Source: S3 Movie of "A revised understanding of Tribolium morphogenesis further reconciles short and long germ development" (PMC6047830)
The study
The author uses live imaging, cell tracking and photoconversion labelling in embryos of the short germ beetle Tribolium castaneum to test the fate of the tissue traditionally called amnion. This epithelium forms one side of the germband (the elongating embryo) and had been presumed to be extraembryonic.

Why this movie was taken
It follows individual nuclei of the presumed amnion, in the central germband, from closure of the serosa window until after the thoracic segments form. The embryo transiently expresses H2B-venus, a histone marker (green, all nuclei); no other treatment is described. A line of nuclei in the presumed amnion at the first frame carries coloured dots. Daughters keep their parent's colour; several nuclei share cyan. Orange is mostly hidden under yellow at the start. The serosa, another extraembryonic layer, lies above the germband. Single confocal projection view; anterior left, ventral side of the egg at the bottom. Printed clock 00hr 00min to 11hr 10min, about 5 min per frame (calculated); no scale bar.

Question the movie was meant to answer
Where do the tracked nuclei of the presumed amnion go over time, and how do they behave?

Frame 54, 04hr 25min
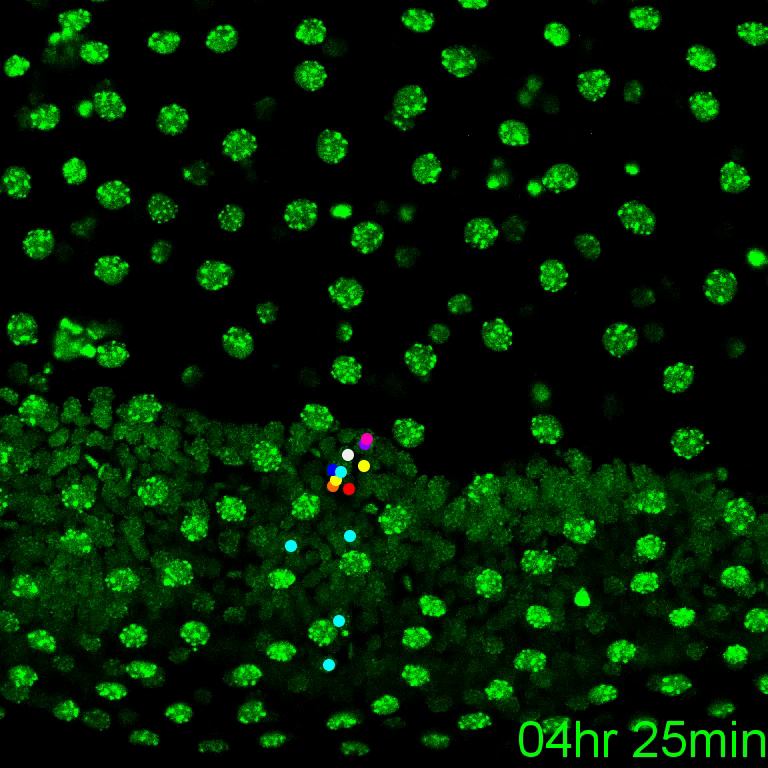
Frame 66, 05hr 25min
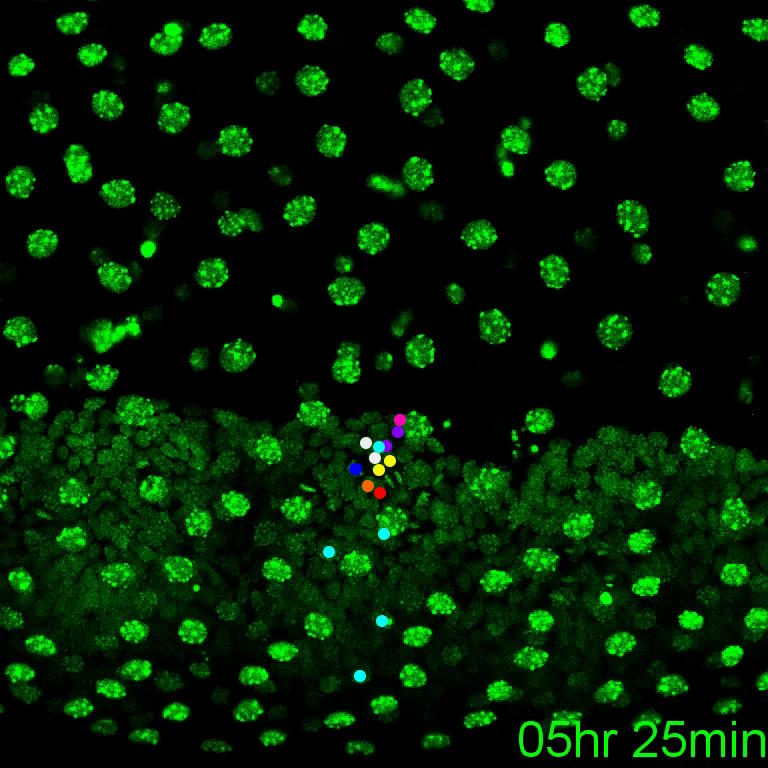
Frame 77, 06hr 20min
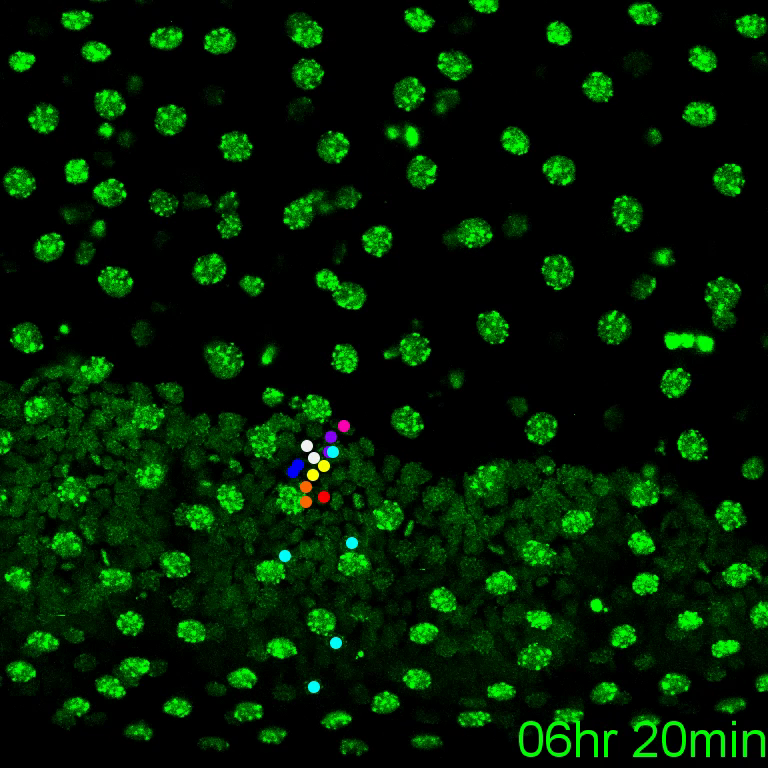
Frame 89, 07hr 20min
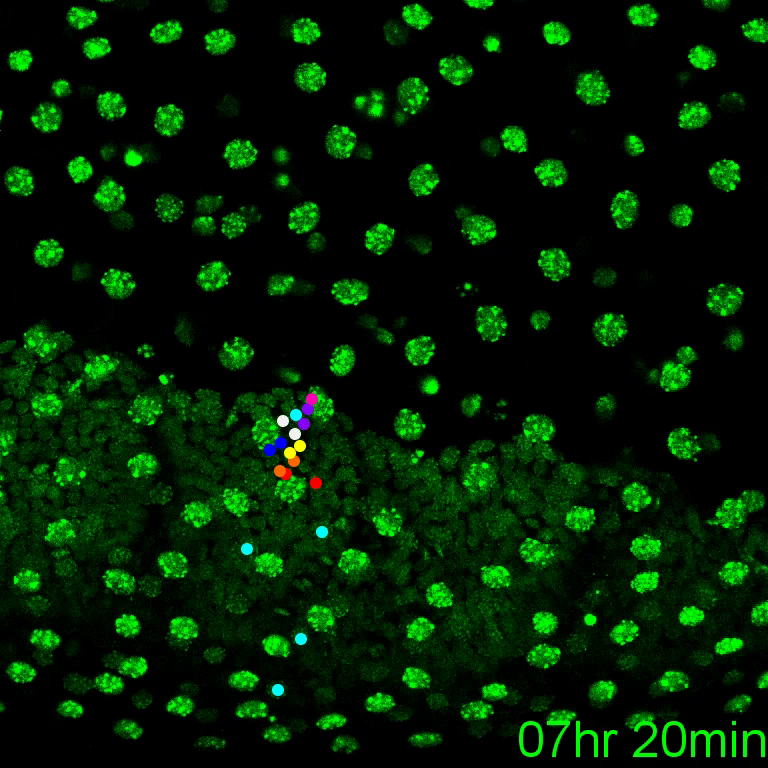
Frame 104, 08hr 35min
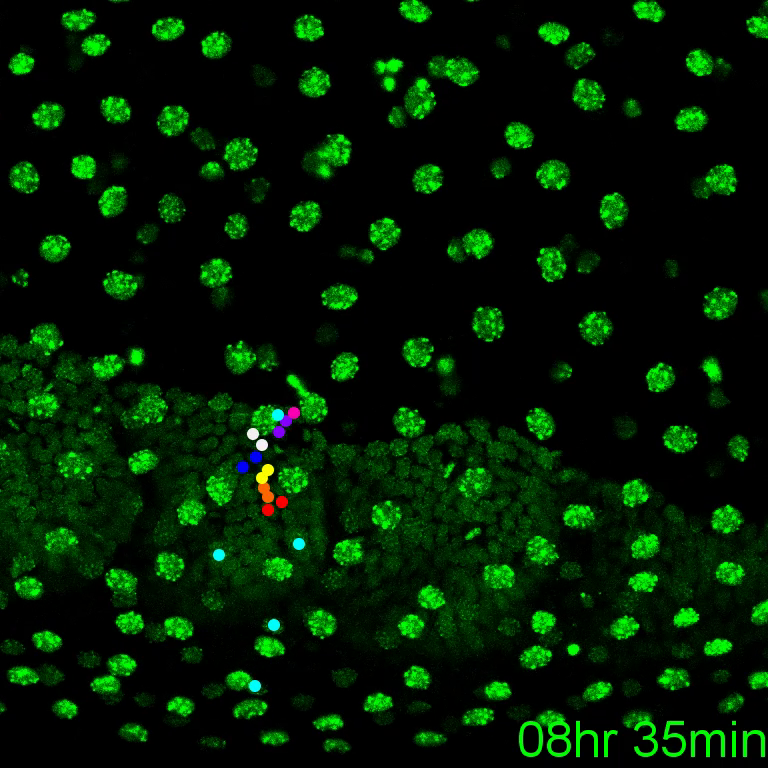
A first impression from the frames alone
The mediolateral file of daughters seems to arise by rotation or rearrangement after division, not from division orientation. Seen: the first yellow pair lies more along the anterior-posterior axis at 04hr 25min, and the blue pair is oblique at 05hr 40min. By 08hr 55min to 09hr 45min both pairs are mostly stacked mediolaterally. White separates mediolaterally from the start, so birth orientation varies. Red is born along the anterior-posterior axis and largely keeps that orientation to the end. Inference: the widening flank may realign cells mediolaterally after division, opposite in sense to earlier germband narrowing, while red at the inner end of the line escapes or resists this. This favours one of the two causes left open in the summary.

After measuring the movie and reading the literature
Some sister cells turn hours after division
In one beetle embryo, two of six tracked sister-cell pairs swung clearly toward the body's side-to-side axis hours after dividing, while the row they sit in was already side-to-side before any of them divided; how far the turning helps to lengthen that row is not settled.

No test here can show why the pairs turn. That needs 3D angles and membranes, and there is one embryo and one line of six dividing lineages.

What is seen is partly what the first reader saw. Yellow sisters are born about 33 degrees from the body axis, hold near 40 degrees for four hours, and swing through side-to-side between frames 104 and 113. Blue goes from about 40 to 73 degrees. Red stays along the body axis. But yellow swings on to 132 degrees, white tips and returns, and orange, left out of the first account, is born side-to-side and ends nearer the body axis.

The counts cut both ways. By frames 108-113, four of six pairs have moved more than 10 degrees toward side-to-side and one has moved away; by frames 114-121 it is three and one. The group change is not distinguishable from chance (p 0.22 and 0.47), but six pairs give little power.

The view itself does not rotate: serosa nuclei turn by 0.2 degrees or less. A change in depth remains possible for yellow, whose nuclei nearly overlap as they turn, less so for blue.

Did turning build the file? The row already runs side-to-side before any division, and its order is largely kept, so turning did not create it. Whether turning helps it grow is open. I first argued that sisters account for only 3-5% of its spread, but that figure is limited by how close sisters lie. Between frames 95-103 and 114-120 the sisters' summed side-to-side offset grows by 13 pixels while the file gains 25, so up to about half could come from them. The surrounding tissue also stretches, by roughly 1.35, and red ends within the limb bud. A stretched, inherited row with some rearrangement fits best, at about 60%. Smooth stretch underpredicts the turns, though my flow estimate is rough.

The claim that division orientation is not the cause is plausible but weakly tested. Six birth angles vary, and 51 plate-like objects near the file show no bias, yet all 230 in the field lean weakly side-to-side (p 0.006), and the detector makes errors.

The paper plots the final row in Fig 2F but reports no sister angles in the passages read. Fig 4 shows lengthening along the body axis elsewhere. The nearest work is the Parhyale limb, with mixed then outgrowth-aligned divisions; chick cartilage sisters pivot into columns. What is left is two late-turning pairs: a modest lead, not a mechanism.

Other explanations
1. First reader's model: pairs turning after division make the file. About 20%. For: 4 of 6 pairs move toward ML by frames 108-113 (3 of 6 by 114-121); summed sister offset rises 13 px while the file gains 25 px. Against: 3 of 6 pairs are born near ML (white, purple, orange), 1 of 6 turns away, 1 of 6 stays; no net change detected (p 0.22, 0.47); the row exists before division.
2. Oriented division builds the file. About 8%. Against: birth angles of 6 pairs span most directions; 51 deduplicated plate-like objects within 70 px of the file show no bias (R 0.10, p 0.60). For: all 230 objects in the field show a weak bias, axis 106 deg (R 0.15, p 0.006), near ML, and 104-135 gives R 0.24, p 0.014. Some objects are interphase or serosal by eye, and the detector found none of the tracked mitoses because dots cover them, so the test is weak both ways.
3. Depth artefact as nuclei ride over the bulging bud. About 12%. For: yellow nearly overlaps while turning. Against: blue does not.
4. View rotation: excluded by serosa.
5. Red 'resists': not needed. Predicted 7->1-3 deg by frame 118 and 7->7-9 by 130 under stretch, though the frame 104-118 fit predicts 27->33-35 and 21 was seen, so it is not settled.

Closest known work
PMC5929908 (passages opened), nearest: Parhyale limb lineages; divisions strictly along AP early, then mixed, then increasingly proximodistal, with outgrowth linked to oriented division. Same: arthropod limb outgrowth at nuclear resolution, mixed orientations as the bud forms. Differs: crustacean; division orientation, not later turning, was measured in the passages read. Left as new: late turning of 2 Tribolium pairs.
PMC5634781 (passages opened): chick growth-plate sisters pivot into a column after mediolateral division. Same: reorientation after division makes a column. Differs: cartilage, systematic; here 2 clear cases of 6, hours later.
PMC5633189 (passages opened): cites earlier fixed work with no such obvious mitotic orientation in Tribolium.
PMC6047830 (source, passages opened): SAZ cells intercalate and the rows lengthen along AP, the opposite sense.
PMC5649079 (opening in search only): limb bud eversion in Tribolium.

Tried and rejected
The sister share of ML variance (3-5%) was first used to dismiss turning; a check shows it cannot, and that argument is withdrawn. Velocimetry as a full explanation gave too small turns and a large check error. Plate detection at tracked births found nothing because dots cover the nuclei. View rotation was tested and excluded. The first dot-fitting run returned nothing.

